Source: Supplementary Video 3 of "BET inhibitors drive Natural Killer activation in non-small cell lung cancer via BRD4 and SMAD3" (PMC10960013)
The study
The authors test how BET inhibitors, drugs that block the BET family of epigenetic reader proteins (such as BRD4), affect immune cells and their interaction with non-small-cell lung cancer cells, using cell lines, patient-derived cells and mice.

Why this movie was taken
It is part of the tests of NK92, a human IL-2-dependent natural killer cell line used as a model for patient NK cells. NK92 cells are mixed with NCI-H1299 human lung cancer cells in a flat (2D) culture. Left panel: vehicle (DMSO). Right panel: the BET inhibitor OTX015 (by the methods, normally 1 µM, given to the NK cells from 24 h before mixing and kept on during co-culture). Green is a live-cell dye loaded into the NK92 cells before mixing; the tumour cells are unstained and seen in the grey transmitted-light image. Incucyte live imaging, stated as 4x; scale bar 400 µm, printed field 1.17 x 0.82 mm. The printed clock runs from 0 to 2 days; the frame interval is not stated.

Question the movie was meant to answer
How do the tumour cells and NK92 cells behave over time in co-culture, and does this differ between vehicle and OTX015?

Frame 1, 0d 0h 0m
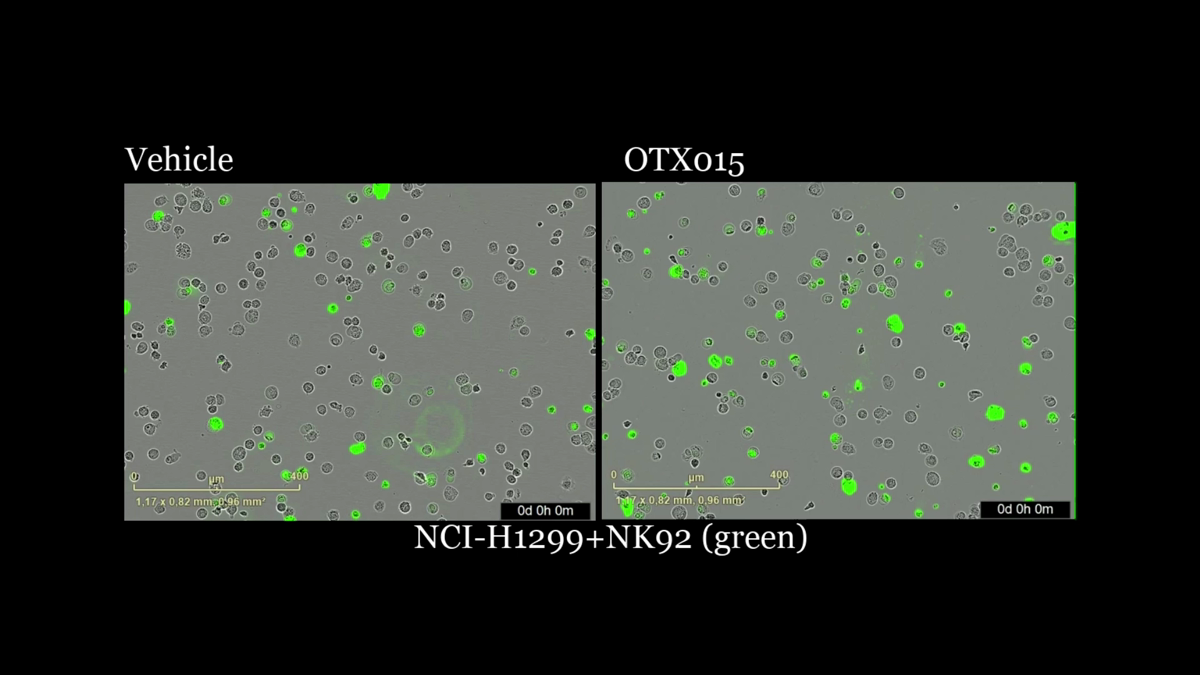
This co-culture tests how well natural killer cells control lung tumour cells. NK92 cells, kept active by IL-2, normally crawl over a target, grip it through adhesion molecules such as LFA-1 and read its surface through activating and inhibitory receptors. When activation wins, they release perforin and granzymes into the contact, and the target dies by apoptosis. NCI-H1299 cells normally attach, spread, migrate and divide, so over two days killing competes with tumour growth. BRD4 and its relatives help maintain transcription, so OTX015 could change the receptors or killing machinery of the NK cells. Because it stays in the medium, it could also act directly on the tumour cells.

At this moment the system is newly mixed and the contest has barely begun. Nearly all the unstained cells, mostly tumour cells, are round and separate, as carcinoma cells are after detachment and before they spread on plastic. Dye-loaded NK92 cells are scattered singly, with a few touching unstained cells; settling alone could explain these contacts. Dye load is uneven, and the largest bright bodies are probably NK clumps or overloaded, damaged cells. The OTX015 field appears to start with fewer unstained cells and more bright ones, so later comparisons should be made against each field's own start.

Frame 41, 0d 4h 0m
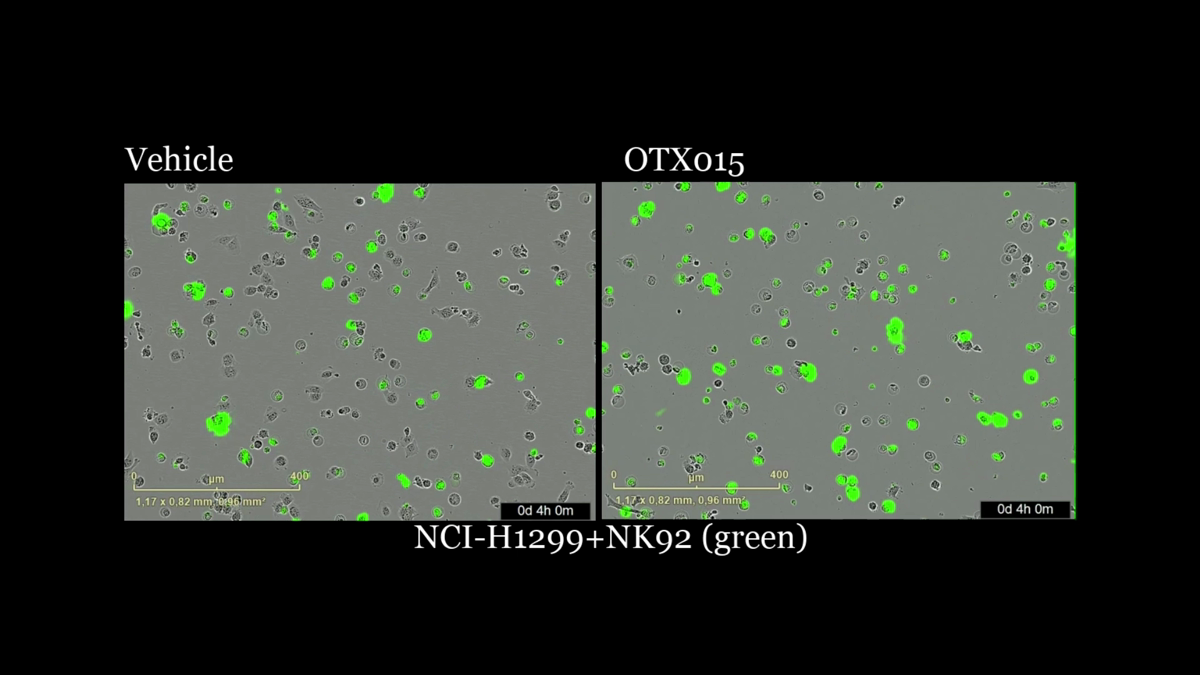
The round cells already meet different fates in the two fields. In vehicle, some H1299 cells have begun to flatten by 2 h, and by 4 h several are spindle-shaped or polygonal, as integrin adhesions and actin protrusion would produce. With OTX015, one cell near the edge forms a broad fan by 2 h, but very few others spread. Instead, many unstained round cells swell into a pale balloon around a dark, condensed body, and then carry dye without moving. About a third of the round cells followed from the start carry dye by 4 h, against about an eighth in vehicle.

This looks like lytic death, with the failing remnant trapping dye that perhaps leaked from NK92 cells. In other epithelial targets, NK cells can kill by a necrotic route with large blebs and membrane leakage (PMC8323222). Nothing here reports rupture or caspases, and NK cells lying on top, or NK cells that were poorly loaded, could mimic some cases. Some large bright bodies also began as single unstained cells, so dye alone does not identify an NK cell or a clump.

Stronger NK attack could cause this, but so could the drug itself: a related BET inhibitor, JQ1, lowers the death-blocking protein c-FLIP in lung cancer lines within hours and sensitises H1299 to the death ligand TRAIL (PMC4741481). Without a tumour-only control, these cannot be separated.

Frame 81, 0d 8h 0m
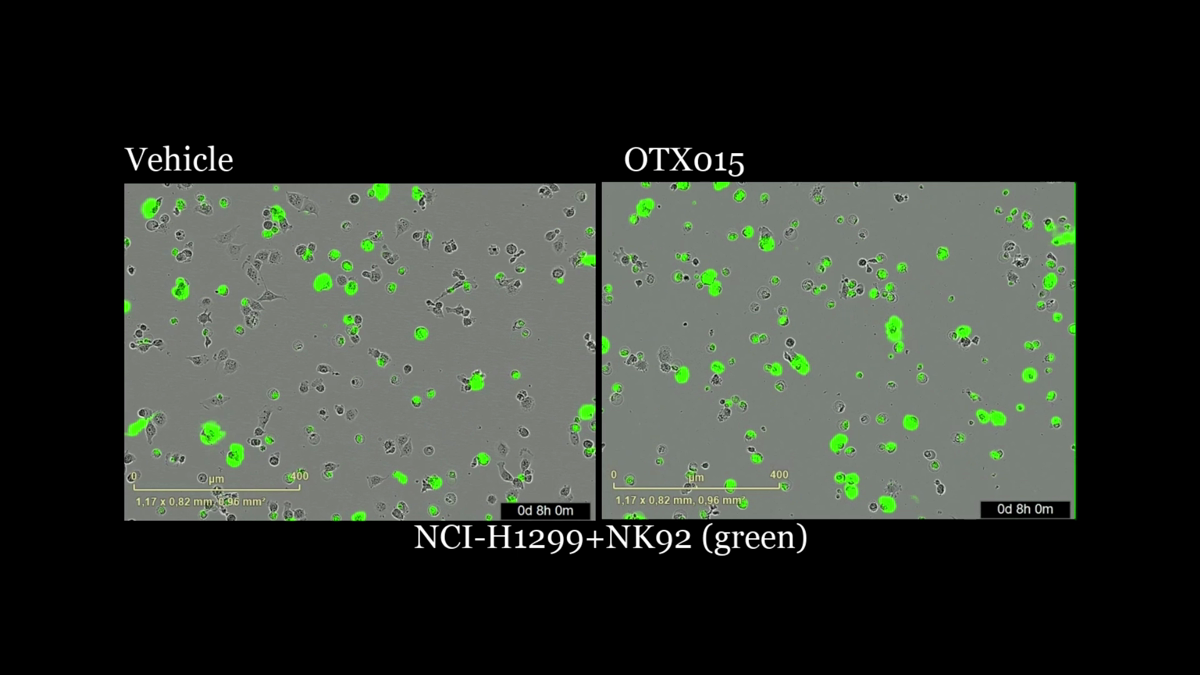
The vehicle tumour cells are moving from attachment to active spreading and migration. More H1299 cells become thin and polygonal or extend pointed processes, and neighbours that were pressed together at 4 h flatten and draw apart by 8 h, as actin-driven protrusion and adhesion turnover would produce. NK contact is not quickly lethal here: one tumour cell, touched by a small dye-loaded cell throughout, elongates by 6 h and is still well spread at 8 h. It may present too weak an activating signal, or killing may simply need longer.

With OTX015, the death-like change reaches about half of the round cells followed from the start, against at most a quarter in vehicle, where moving neighbours inflate the figure. These cells keep their places while dye fills a condensed body, often inside a pale swollen rim. About half of them began more than 40 µm from any dye-positive cell, so they did not start in contact with a visible NK92 cell, though a brief hit between frames or by an undyed NK cell would be missed. A few treated cells stay ragged or spiky beside dyed cells, which could be blebbing, retraction or attempts to spread. Most large bright bodies hardly move, whereas several in vehicle shift or reshape.

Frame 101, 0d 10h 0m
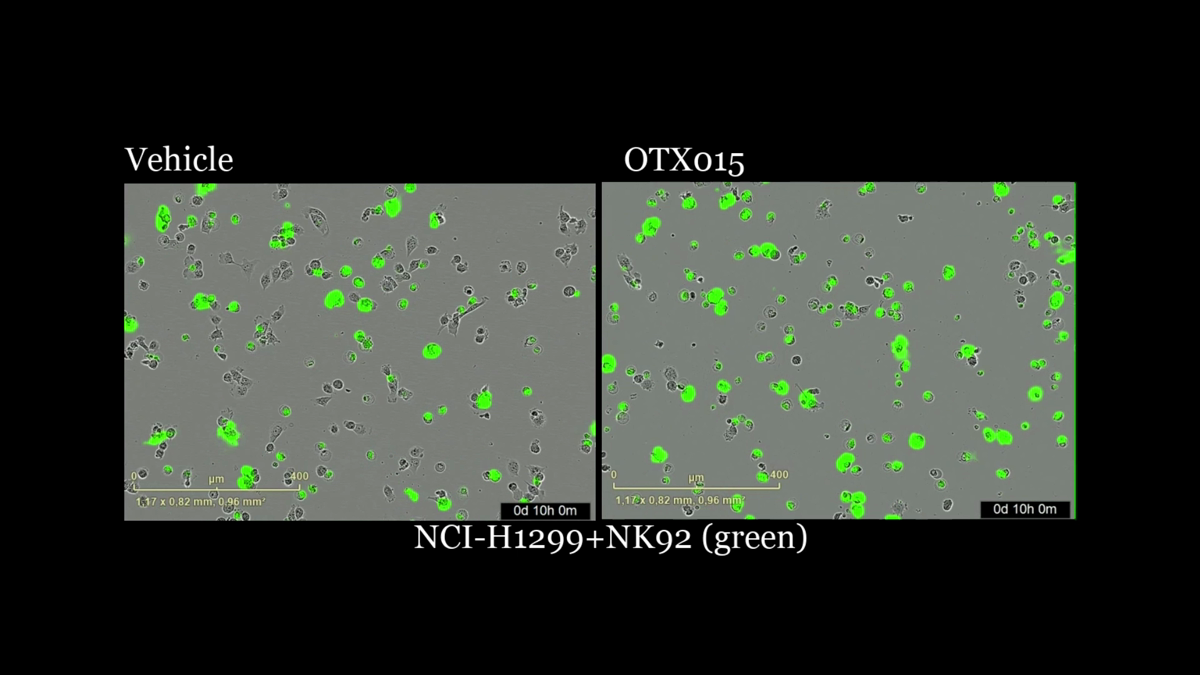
Some OTX015-treated tumour cells spread again, so their adhesion is not abolished. A spiky cell near the edge, which had already formed a broad fan at 2–4 h, elongates into a spindle, and a ragged group under dye-loaded cells flattens and sends out a pointed process. At least some of the dark, spiky cells are therefore alive and cycling between contraction and protrusion. They are a minority: most of the swollen or dye-filled round cells stay exactly where they settled, and one that was still mostly clear at 6 h is now filled with dye.

Tumour cells also rearrange around one treated clump, where a dark cell changes position, a thin process appears and a ragged edge spreads from beneath. This could be tumour migration, clump movement or both, and is no clear kill. Most other dye-positive cells keep their neighbours once the shift of the whole field is discounted, which fits dead or unattached cells as well as NK cells that do not search.

In vehicle, H1299 cells continue spreading, and one touched by an NK92 cell elongates further, while several NK clumps reshape. Contact is still not followed by obvious tumour loss there.

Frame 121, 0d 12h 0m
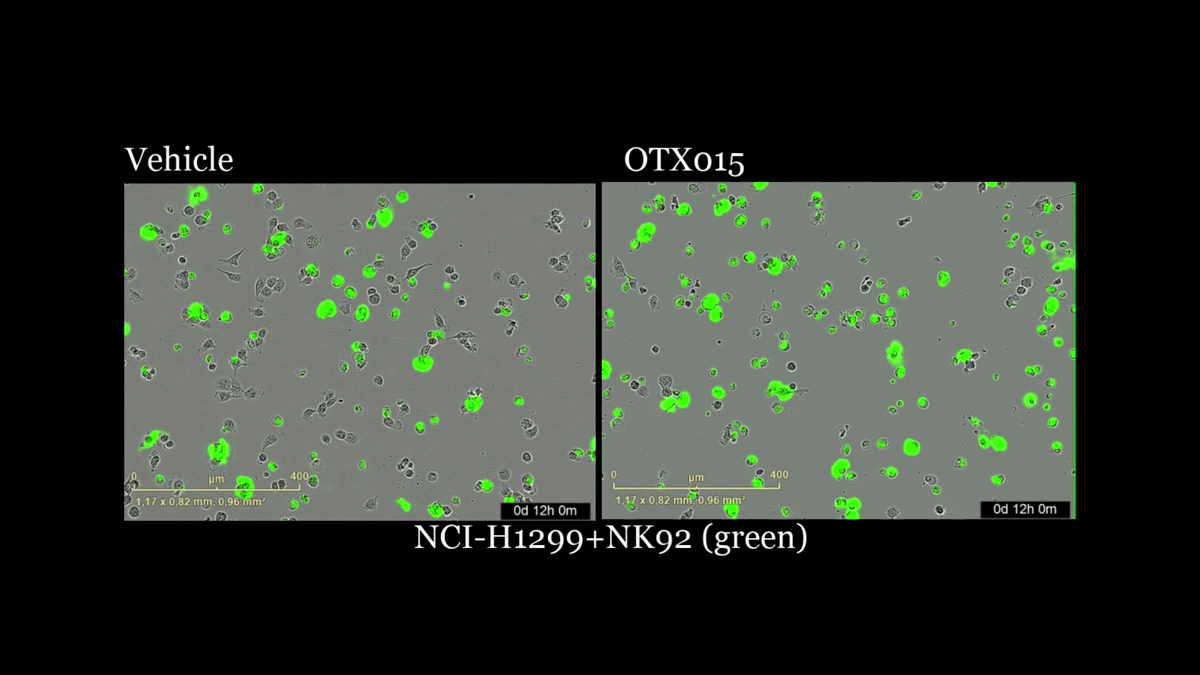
The vehicle tumour cells are now reshaping their own neighbourhoods. Two H1299 cells joined by a thin bridge become separate spindles, rounded neighbours flatten into a linked chain, and another group spreads as a loose patch. Actin protrusion at the front with adhesion release at the rear would produce this. A tumour cell also comes to rest against a large bright body that barely moved, so contact can arise through tumour migration as well as NK searching. The elongated cell touched by an NK92 cell shortens but stays spread, which is not evidence of killing.

With OTX015, a few more tumour cells extend processes, including some beside dye-loaded cells. One bright clump leaves its place and one appears beside another clump, while two others apparently join, so these clumps are not static, although crawling and passive drift cannot be separated at this interval. The early round cells divide into two kinds: a few motile, angular ones, and a larger set that gained dye in place and has not moved since. The growth of that second set has nearly stopped, so most of the death-like change happened within the first 8 h. Vehicle shows no clear tumour clearance.

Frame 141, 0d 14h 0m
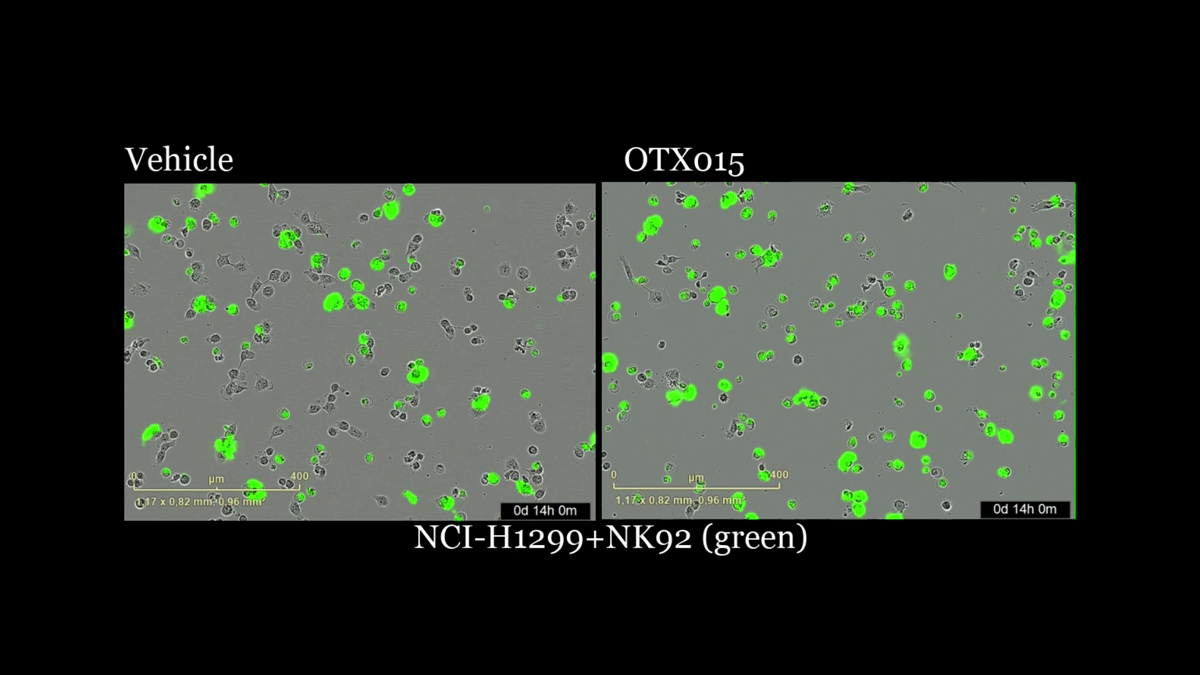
With OTX015, the few motile tumour cells keep spreading, even directly beneath dye-loaded cells. One H1299 cell under a small dyed group flattens into a broad, ragged sheet, another near the edge opens into a wide fan linked by a thread to a spindle-shaped neighbour, and a dark cluster becomes angular and branched, so these treated cells still build protrusions and adhesions. Contact with dyed cells is not preventing this.

One treated clump moves roughly 50 µm together with an attached dark cell, while an adjacent dye-positive cell stays put. It goes the way the thin process beneath it pointed, and that process is no longer visible. Probably a tumour cell migrated with dyed cells on board, though NK crawling could also explain it. Most other dye-positive cells, including the ballooned ones, keep their places.

In vehicle, some H1299 cells remain spread, but others shorten and round up, including the long cell followed earlier. Migrating cells can do this between protrusions; rounding alone is not death. A large bright body also shifts, and its tumour neighbour is no longer distinct, perhaps overlapped. No motile tumour cell has yet been seen to die in contact in either field.

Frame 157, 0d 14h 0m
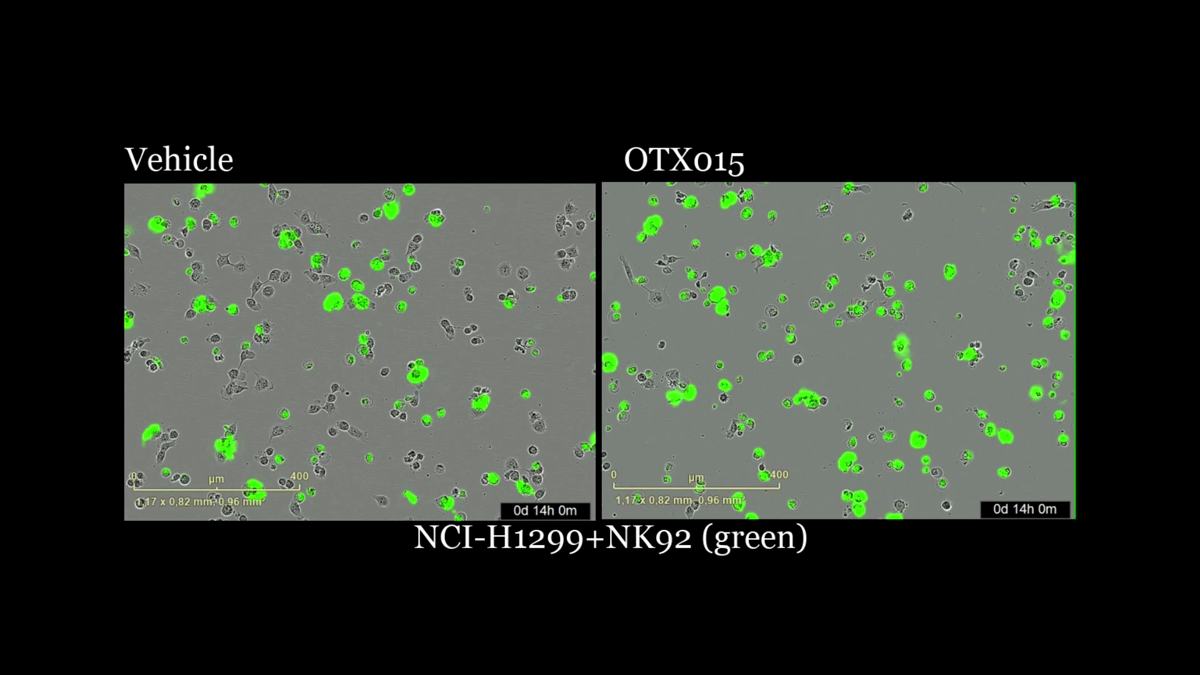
No biological time has passed here: the clock still reads 14 h, and the NK92 cells, their clumps and the tumour cells keep the same shapes and contacts in both fields. This is the same moment shown again, so the stillness says nothing about stalled migration, stable NK–tumour contacts or resistance to killing.

The co-culture therefore stands where it did. Many vehicle H1299 cells are spread or spindle-shaped, while most OTX015-treated ones remain compact, with a few flattened or branched, including the broad cell beneath a small NK group. Whether that cell survives its NK contact can only be judged once the clock advances.

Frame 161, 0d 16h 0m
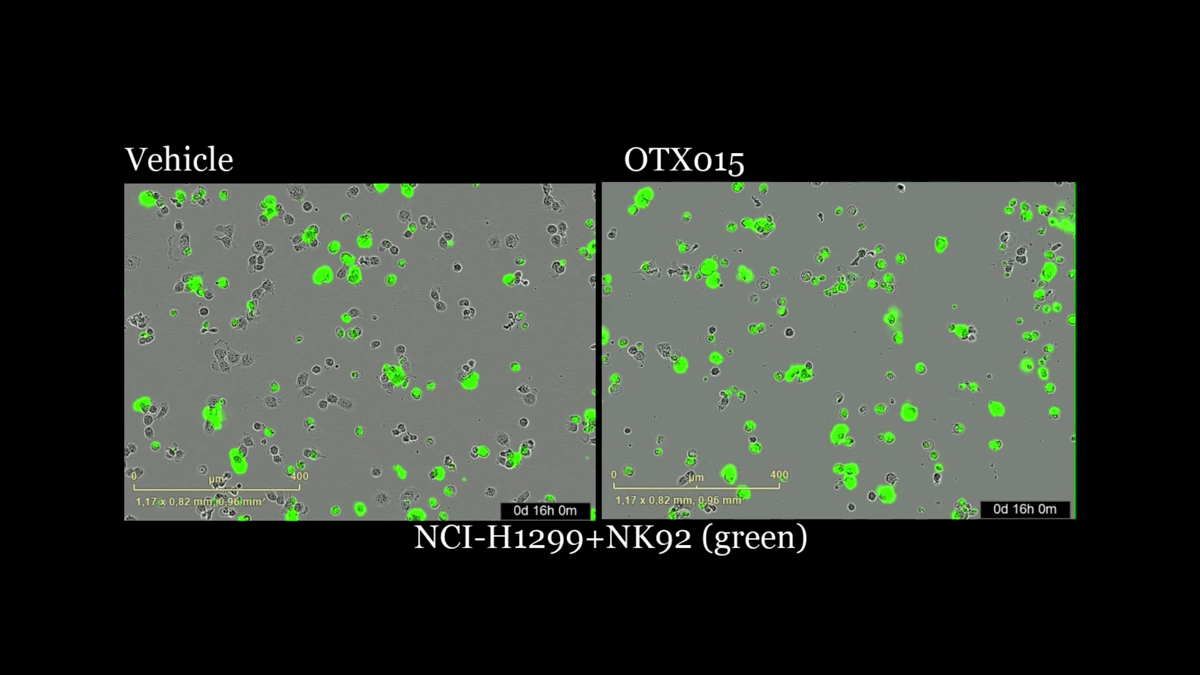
The NK92 contacts reorganise in both fields, but death remains unproven. Under OTX015, the broad H1299 cell beneath the small NK group loses much of its visible sheet. The dye-loaded cells now lie in a chain beside a thinner, ragged remnant, and another ragged cell under NK92 cells also narrows. Contraction after a lytic hit is possible, but so are rear retraction during migration and overlap by the NK cells. Another treated tumour cell shifts around an NK clump without separating, while a dark, unstained cell newly appears against a single NK92 cell, so contacts still form. One large NK clump loses its partner and another appears farther away, suggesting weak anchorage or drift.

In vehicle, some H1299 cells spread broad, thin lamellae, a sign of continuing actin protrusion and adhesion. One NK clump apparently shifts roughly 70 µm onto the site of a neighbouring tumour cell, after allowing for movement of the whole field. That could hide the target, so its disappearance from view is not a kill.

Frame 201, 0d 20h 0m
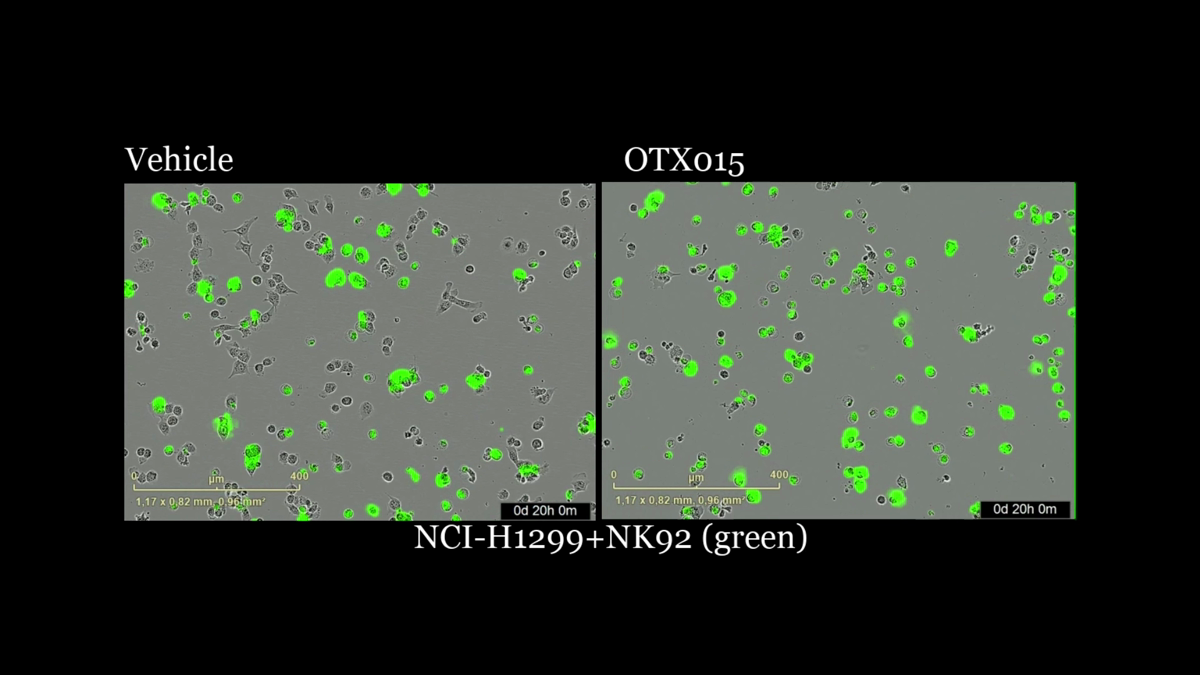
The vehicle tumour cells enter a stronger phase of spreading and migration, and the NK92 cells are not holding them back. Several H1299 cells become stellate or long spindles and some link into chains. Two compact neighbours open into a broad, branched shape only between 18 and 20 h. Pointed tumour edges also emerge beneath an NK clump, so contact still permits adhesion and protrusion.

With OTX015, the broad cell under the small NK group re-forms a ragged sheet by 18 h and extends an angular edge by 20 h. A second cell under NK92 cells rounds, then elongates again. This corrects my 16 h suspicion of a lytic hit: both were more likely cycling between contraction and protrusion. Most treated tumour cells nevertheless remain compact.

One treated NK clump pivots and reshapes with a dark cell still attached, while two joined clumps separate, so these aggregates are neither fixed nor rigid. A tiny dark cell between two NK92 cells looks more broken up, possibly through apoptosis, but one such cell does not establish stronger killing.

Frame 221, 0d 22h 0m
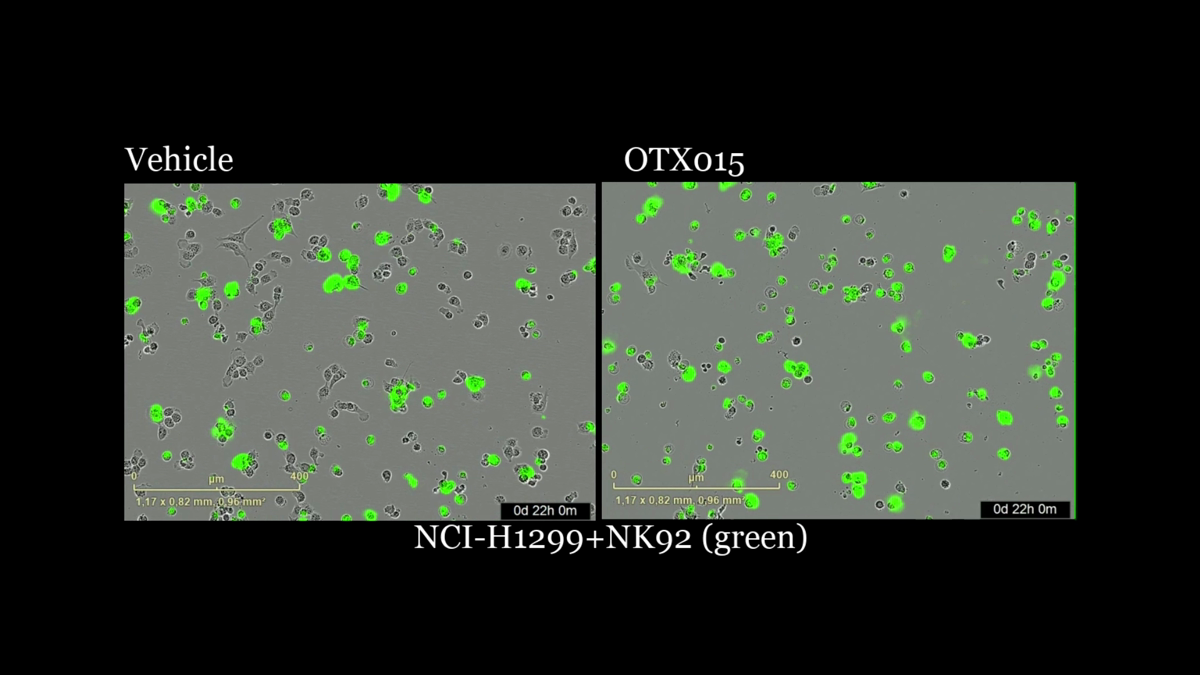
The vehicle tumour cells turn out to be cycling between spreading and contraction rather than spreading steadily, so the surge I described at 20 h was partly transient. The broad, branched pair returns to compact cells, and a stellate trio loses its points while two neighbours join it in a chain. Elsewhere, compact H1299 cells open into an elongated cluster, and one extends a broad lamella. Alternating actin protrusion and actomyosin contraction could drive this; division may add cells, but no mitosis is clear.

A large vehicle NK92 clump loosens into lobes around unstained cells, and a spindle-shaped cell under another clump loses its outline. That could be attack, retraction or overlap.

With OTX015, the broad cell under the small NK group again loses its sheet and the second one compacts, repeating their earlier cycle. Near a ragged tumour cell, one of two adjacent clumps apparently shifts roughly 100 µm, possibly by drift. A compact, contacted tumour cell is therefore still no proof of killing.

